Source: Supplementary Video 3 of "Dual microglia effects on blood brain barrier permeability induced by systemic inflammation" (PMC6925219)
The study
The authors image the brains of living mice repeatedly by two-photon microscopy, through a glass window over the left primary motor cortex, to study microglia and the permeability of the blood-brain barrier during systemic inflammation. Inflammation is induced with lipopolysaccharide (LPS, 1 mg/kg, injected into the abdomen once a day for 7 days).

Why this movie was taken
It follows one field of view before and during LPS treatment. Green is GFP in Cx3cr1-GFP mice, marking microglia (this promoter is also active in macrophages and monocytes). Red is 10 kDa fluorescent dextran, injected into the bloodstream before each imaging session; it fills the blood vessels, and red signal outside them is used as the measure of barrier permeability. It is a montage with one image per day, printed Day -7 (a week before LPS) to Day 7; an 'LPS' label is printed on the Day 7 frame. Single panel. Scale bar 50 µm.

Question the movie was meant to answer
Do the distribution of the red dextran and the position or shape of the green cells change between the baseline and LPS periods, and if so, when and where?

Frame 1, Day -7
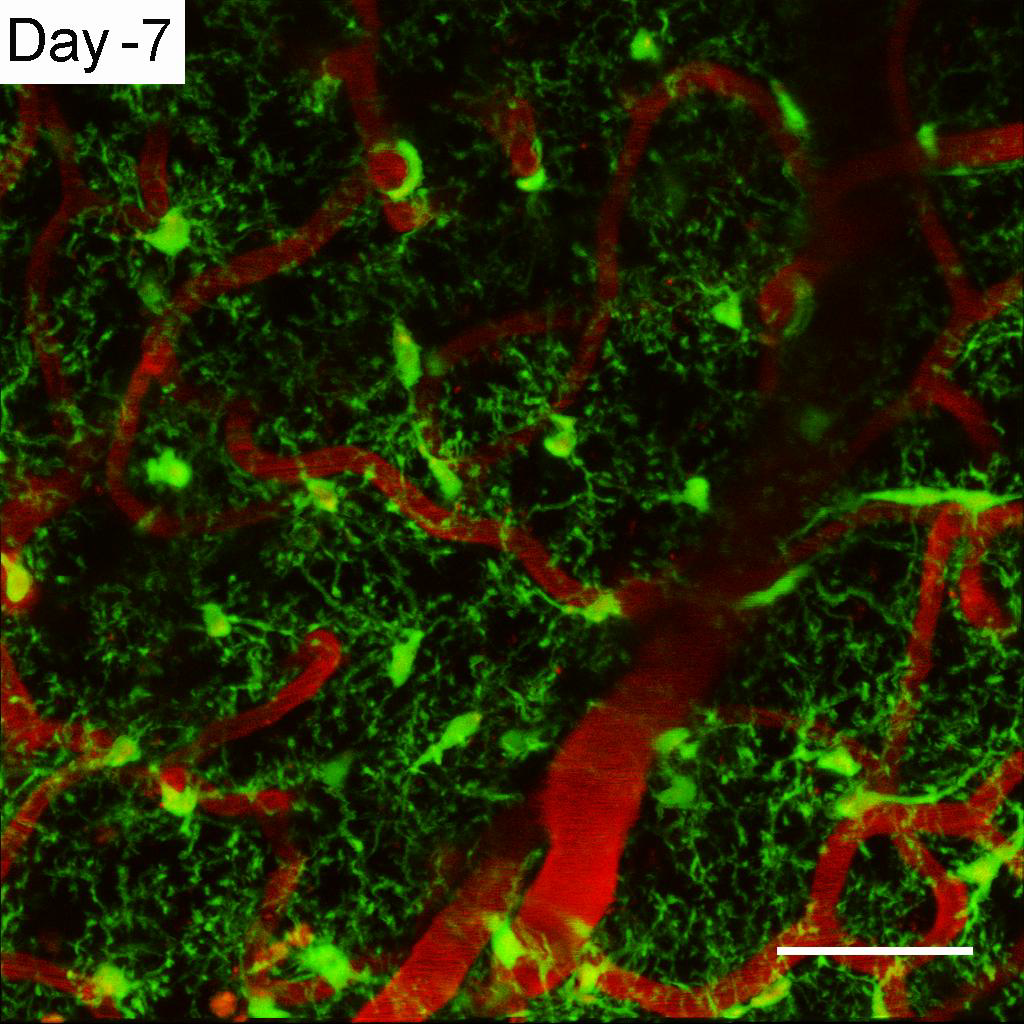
This patch of motor cortex is a neurovascular unit at rest, a week before any LPS. Endothelial cells lining the vessels, sealed by tight junctions and low in transcytosis, form the blood-brain barrier; pericytes and astrocyte endfeet support it but are unlabelled here. The barrier is holding: the 10 kDa dextran fills a large vessel and its surrounding capillaries with sharp edges, while the parenchyma between them stays almost free of it.

GFP-positive microglia tile the tissue, each with a small soma and fine, branched processes that reach into its own territory. In other live-imaging studies such processes move constantly, sampling synapses and vessels; a single daily image cannot show that. Most somata sit in the parenchyma, but several already touch capillaries, one curving around a vessel, so vessel contact is part of the baseline. Thin, elongated cells along the large vessel and its branches may include perivascular macrophages, which also express Cx3cr1; elsewhere these keep mainly to arterioles and venules and lack processes, while the myeloid cells on capillaries are microglia (PMC12216979). Where the two signals overlap in a cell, it could have taken up dextran, simply lie over a vessel, or spill some GFP light into the dextran channel.

LPS given in the abdomen probably reaches this system mainly through circulating cytokines and activated endothelium. The experiment asks whether microglia then move to vessels or change shape, and whether dextran escapes before or after they do.

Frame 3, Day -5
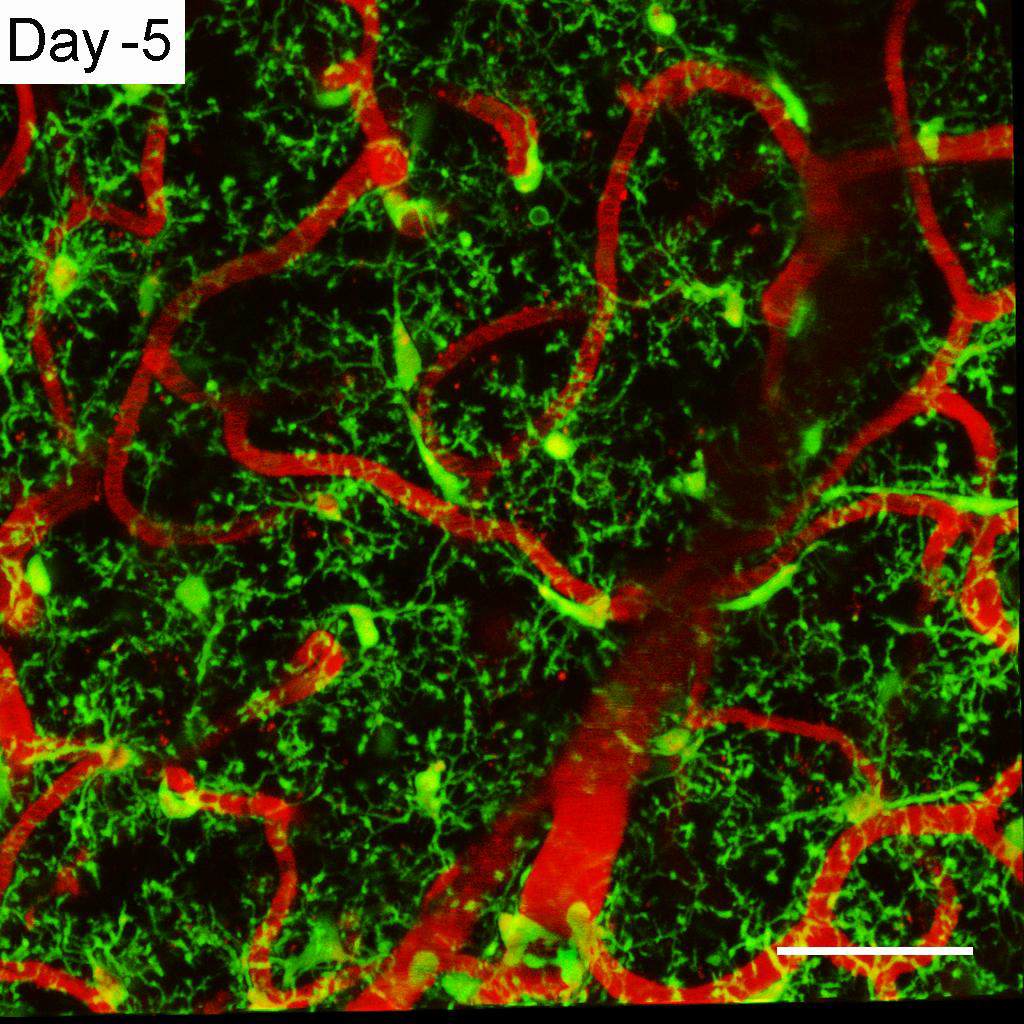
Before any LPS, the barrier still holds and the microglial network persists while some of its cells appear to shift. Dextran fills the lumens more brightly than two days ago, probably because of dose, timing or imaging conditions, but the parenchyma stays dark, without a diffuse halo around vessels. Scattered dextran-channel specks are easier to see in the tissue and inside a few GFP-positive somata. They could be tracer taken up after earlier injections or autofluorescent lysosomal material, so they are weak evidence of leakage.

Several elongated cells keep their places along vessel walls, as expected of settled perivascular macrophages or vessel-associated microglia. Some parenchymal somata change more: one that lay inside a capillary loop is gone from view by Day -6, and others appear in new spots. Slow baseline migration is possible, but a capillary link newly in view shows that the imaged depth also differs. Processes remain finely branched, with no sign of activation or of general gathering at vessels.

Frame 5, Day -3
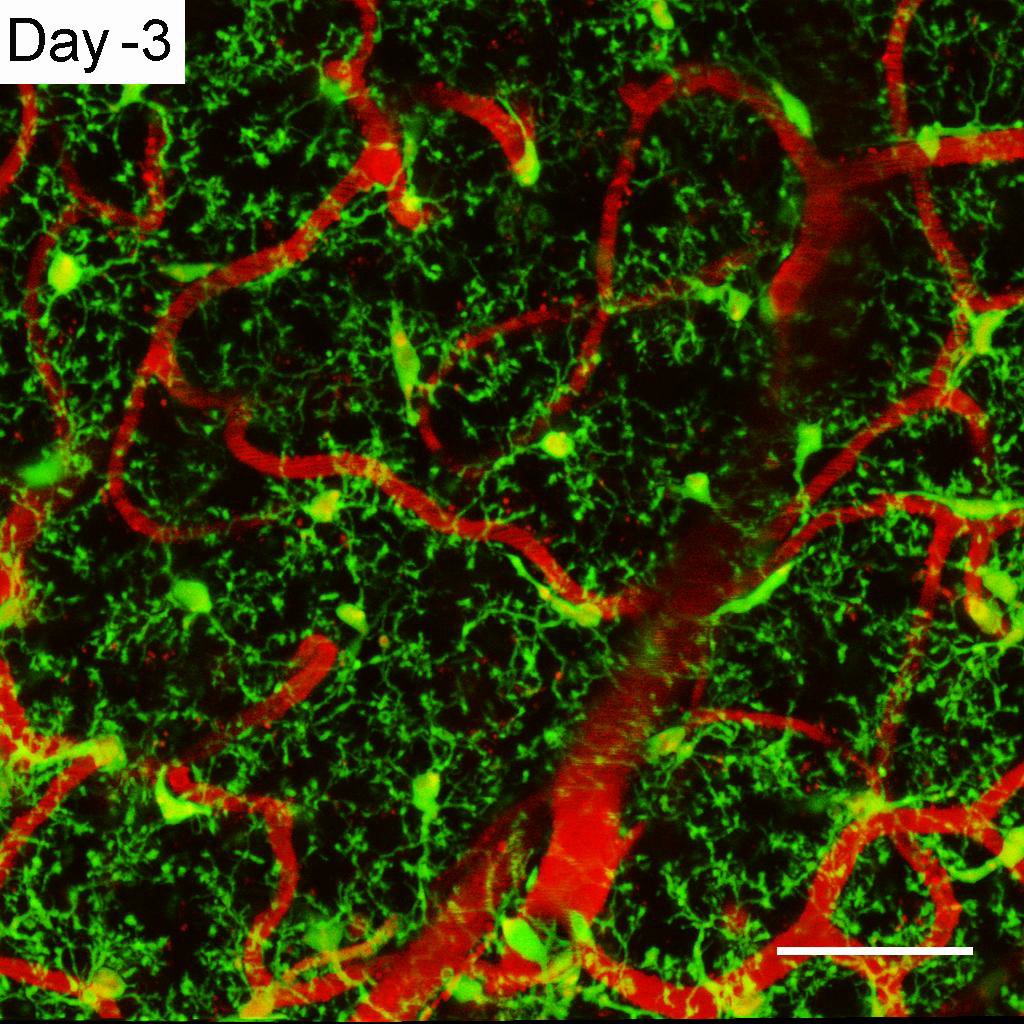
The barrier still holds three days before LPS, while individual GFP-positive cells remodel within a largely stable microglial network. Vessel dextran dims on Day -4 and recovers by Day -3 without any spreading tracer cloud, which fits variable filling or imaging depth better than a permeability change.

On Day -4, processes near one persistent parenchymal soma form ring-shaped endings, the larger about 10 µm across, that are gone a day later. Microglia elsewhere form such cups when engulfing debris or wrapping cell bodies, so this is probably routine surveillance or clearance, though no cargo is visible. A smaller ring elsewhere, about 5 µm across, behaves differently: it keeps its place from Day -5 through Day -3, dimming without disappearing. That is long for a single engulfment, so it may be a process wrapped around a fixed element such as a neurite.

Vessel contact turns over too: a soma becomes visible at a capillary branch by Day -4 and stays, while an elongated profile against another capillary is lost by Day -3. Such losses qualify my earlier view of these as settled cells, although depth differences could contribute. Most somata keep their places, with no net gathering at vessels.

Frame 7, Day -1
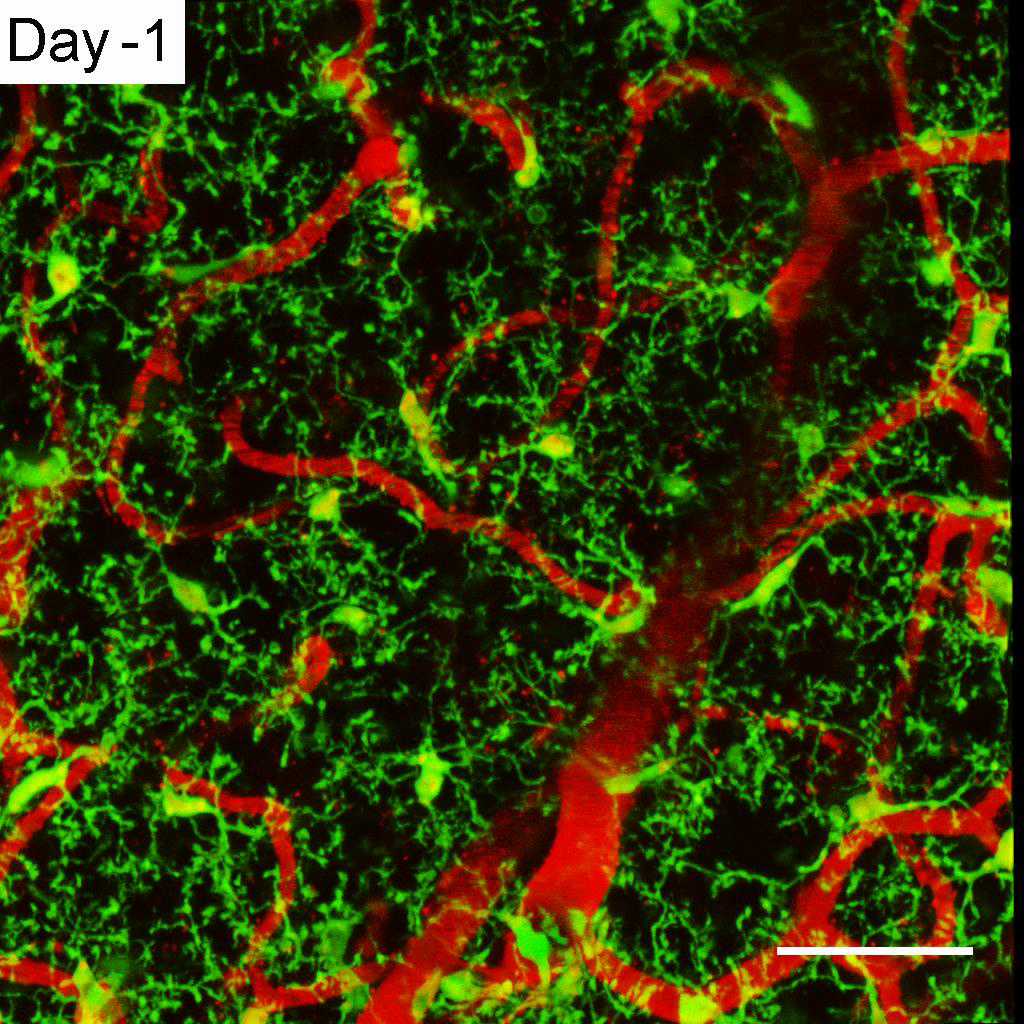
Without any inflammatory stimulus, a few microglia or macrophages appear to shift position along or toward vessels, while the barrier stays closed. An elongated cell near the central capillary loop keeps its place through Day -2, then lies against the loop by Day -1, roughly 15 µm away. Beside the large vessel, a rounded cell becomes elongated by Day -2 and touches the wall a day later. At a capillary fork, a soma at the junction gives way by Day -2 to an elongated body between the branches. In other chronic imaging, cortical microglia show limited turnover and migration at rest (PMC8341987), and daily sampling cannot exclude replacement by a neighbour, but baseline vessel contact is clearly dynamic.

A compact GFP-positive cell sits at the large vessel only on Day -2; it could be a passing monocyte or a macrophage. It overlaps the filled lumen, so its dextran signal need not mean uptake.

Most somata remain in place. Processes look thicker on Day -1 but stay branched, and without LPS that probably reflects signal or depth. Dextran forms no halo, so these shifts occur without detectable leakage and set the baseline for judging LPS.

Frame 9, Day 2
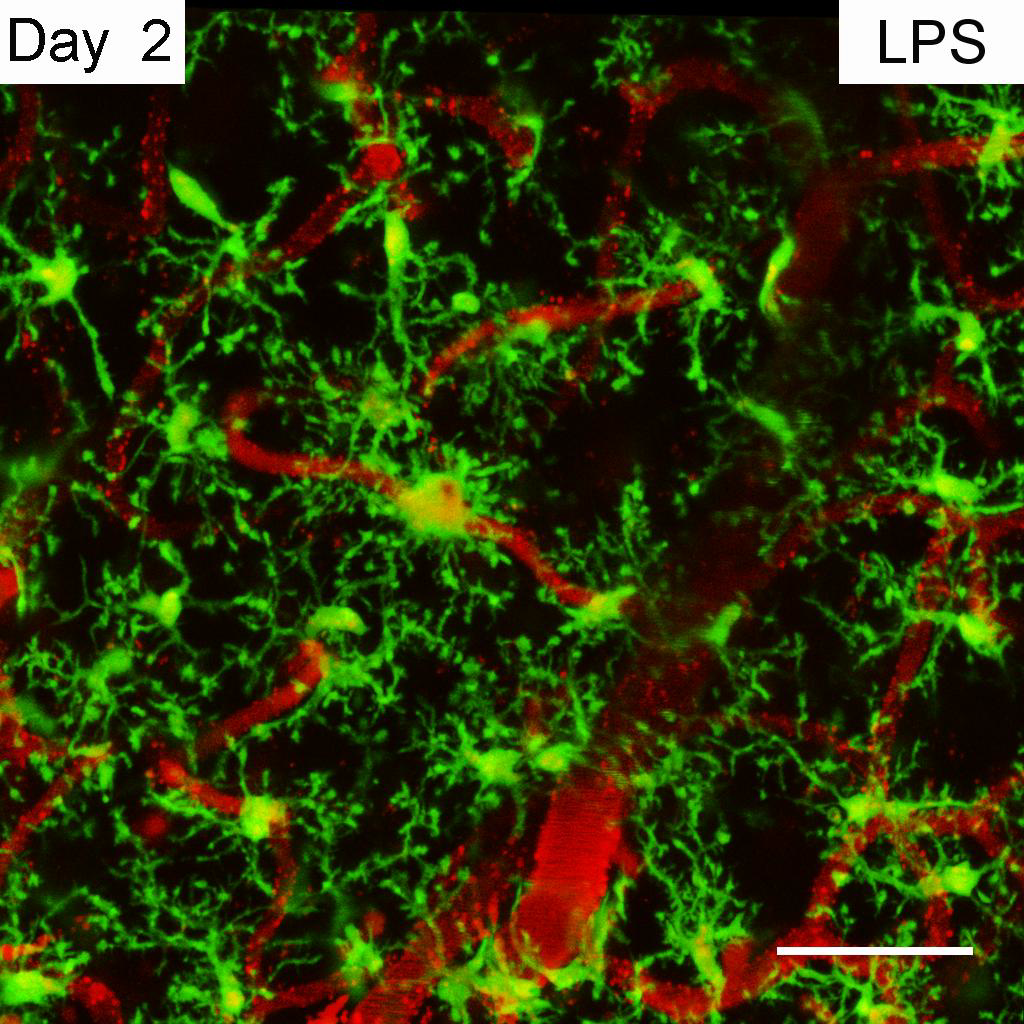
LPS is now shifting the microglia from surveillance toward a reactive, vessel-associated state, while the barrier shows no clear opening. On Day 1 most arbors still look like baseline, but the change has begun at vessels: a soma wraps the central capillary where none sat on Day -1, and the cell at that capillary's end near the large vessel grows thick, bushy processes.

By Day 2 the response is widespread. Somata enlarge, from a median of about 50 to 75 µm², processes thicken and lose roughly 30% of their length per area compared with Day -1, and even tiling gives way to gaps. Several parenchymal somata are gone from their places, including one inside the central loop, while others sit on capillary walls or close to the large vessel. Migration probably contributes, driven perhaps by signals from activated endothelium, though daily sampling and depth shifts cannot exclude replacement.

Dextran dims and looks grainier in vessels, with more specks along walls, possibly endothelial or perivascular uptake. A dextran-bright body about 9 µm wide lies beside the large vessel on Day 1 only; it has no GFP and could be a vessel cut end-on or a brief pool of tracer. No diffuse halo forms, but the weaker filling would hide a small leak. Microglial change therefore precedes detectable leakage here.

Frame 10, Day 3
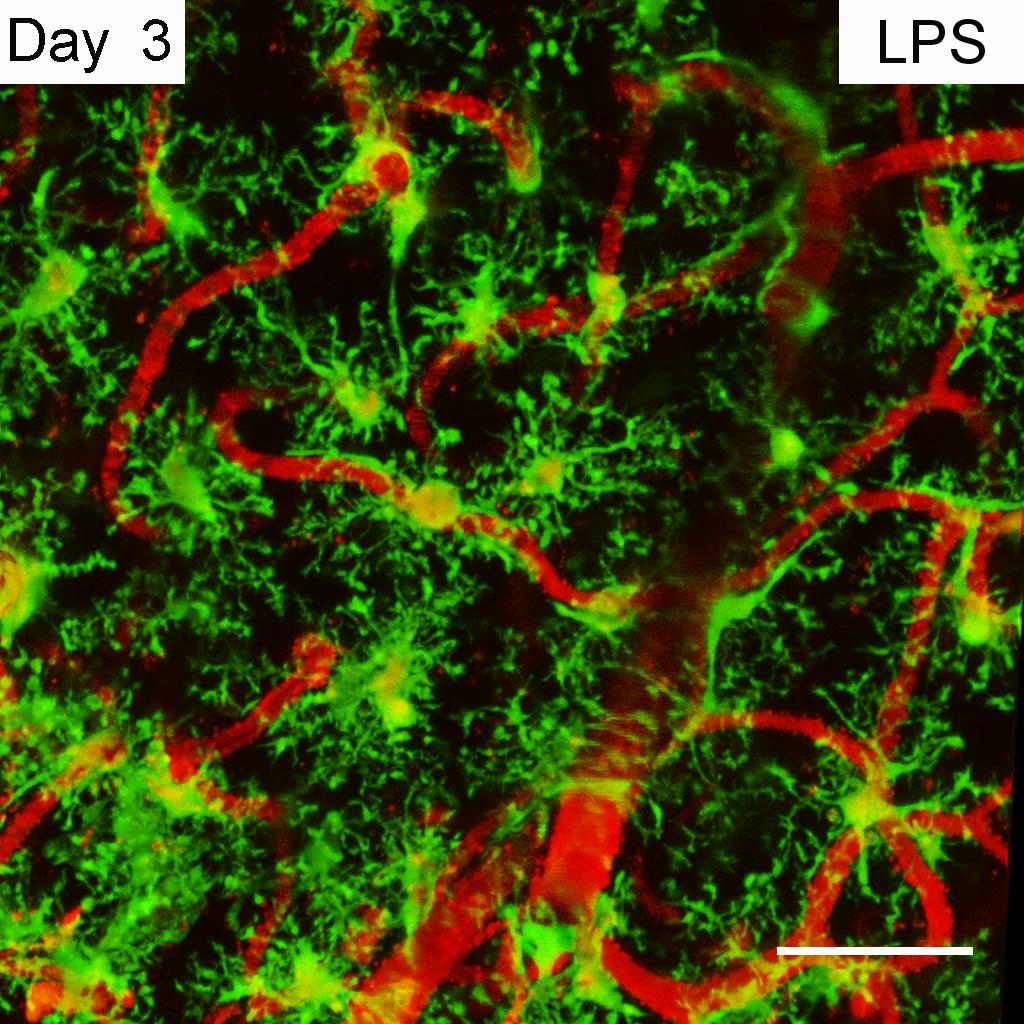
The microglial response is settling onto the vasculature while the barrier still holds, and brighter dextran filling makes this a better leak test than Day 2: capillaries stay sharp-edged, and dextran across most of the parenchyma is no higher than on Day -1. Small dextran specks lie scattered in the tissue. Mixed signal in several somata is probably GFP spilling into the dextran channel, because the study's dextran-only version of these images shows no filled cell bodies where the clearest examples sit in the parenchyma.

The soma wrapping the central capillary stays there, as does the one at the lower capillary junction. Another soma now sits at an upper capillary fork, and a cell where a branch meets the large vessel extends long processes along both walls. Traffic is not one-way: the soma capping one capillary end is gone, and a bushy cell lies roughly 20 µm away in the tissue. Endothelial chemokines or ATP probably guide these moves, though replacement remains possible.

The cells also keep swelling: cell bodies with their thick inner processes reach a median near 115 µm², about twice baseline. Dense arbors are again visible around many cells, and total process length has begun to recover from its Day 2 low without reaching the Day -1 level. This looks like bushy, reactive remodelling, not collapse to an amoeboid form.

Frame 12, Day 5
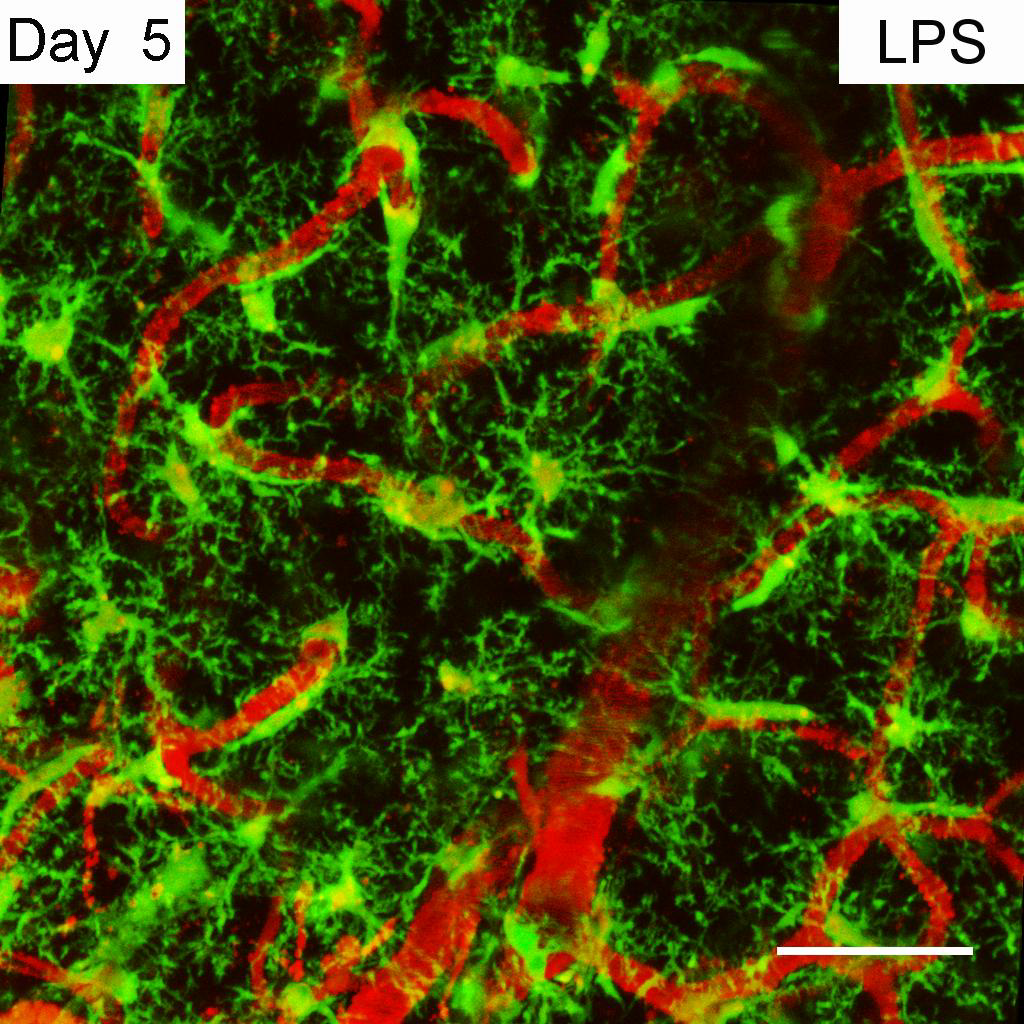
Microglia are still accumulating on the capillaries, and many now lie flattened along the wall instead of just touching it. A parenchymal soma seems to take two steps: it disappears from above the central capillary, a similar cell appears roughly 30 µm away on Day 4, and by Day 5 one sits against the nearest capillary. On the lower-left capillary, a soma arrives by Day 4 and an elongated body hugs the wall by Day 5, when another cell caps the tip. The bushy neighbour loses its arbor on Day 4 and then leaves, so it may be that second cell. Chemokine-guided migration would fit, though replacement or infiltrating monocytes remain possible.

Arbors look finer by Day 5, and somata begin to shrink, so vessel association does not require amoeboid collapse.

The barrier shows its first diffuse change. Capillary edges stay sharp, but dextran between the vessels rises on Day 4 and stays up on Day 5, about twofold at the lower left and nearly as much beside the large vessel, while tissue near the central capillaries barely changes. Lumens are no brighter than before LPS, so stronger filling does not explain it. Slow, uneven leakage fits, though scatter or the drifting imaging depth could add to it. Whether this close contact seals or weakens the wall cannot yet be told.

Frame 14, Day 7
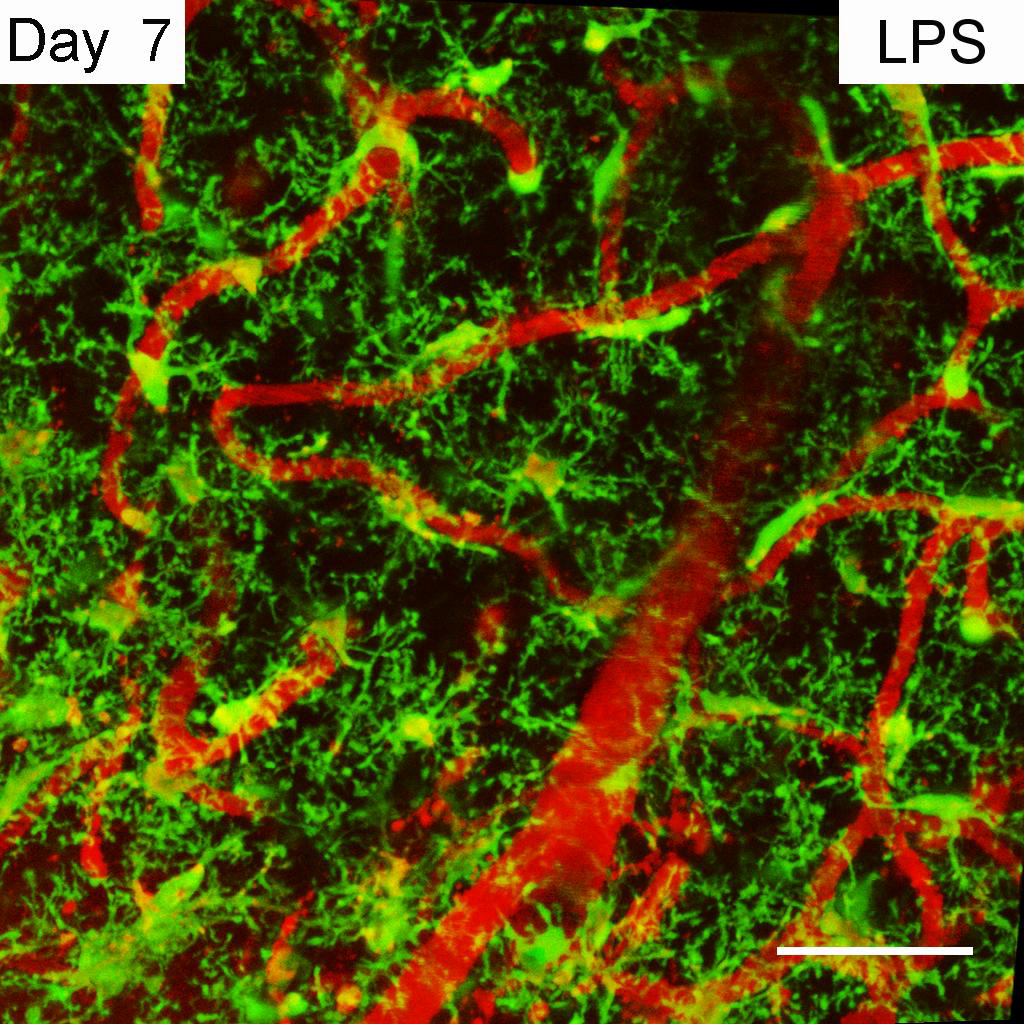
After a week of LPS, microglia still hold the capillary wall, and tracer in the tissue has become widespread. Dextran between vessels rises again on Days 6 and 7, to roughly twice the Day -1 level even near the central capillaries, about threefold beside the large vessel and several-fold at the lower left, while the lumens are no brighter. Capillary edges stay sharp, so slow, diffuse leakage fits better than rupture. Dextran globules already flanked one side of the large vessel on Day 5; by Day 7 new globules and short branching profiles appear on the other side, which could be tracer pools, phagocytes or small vessels newly in view. The imaged depth has moved, since the central loop fades and other vessels appear at the lower left, and GFP background rises there too, so part of that haze may be optical. Mixed signal in somata can be GFP spillover and is weak evidence of uptake.

Vessel contact keeps turning over. A soma hanging off the upper-left capillary draws in against its wall, and the cell at the hairpin capillary's bend leaves by Day 6 as another appears on the neighbouring capillary about 20 µm away. The wrapping soma thins out along its capillary, and a stellate cell at a right-hand branch disappears. Outside the hazy lower-left area, 27–28 somata touch vessels, against 11–22 before LPS. Fine arbors are back to their Day -1 density. Prolonged contact might damage endfeet or junctions, but neither is labelled.

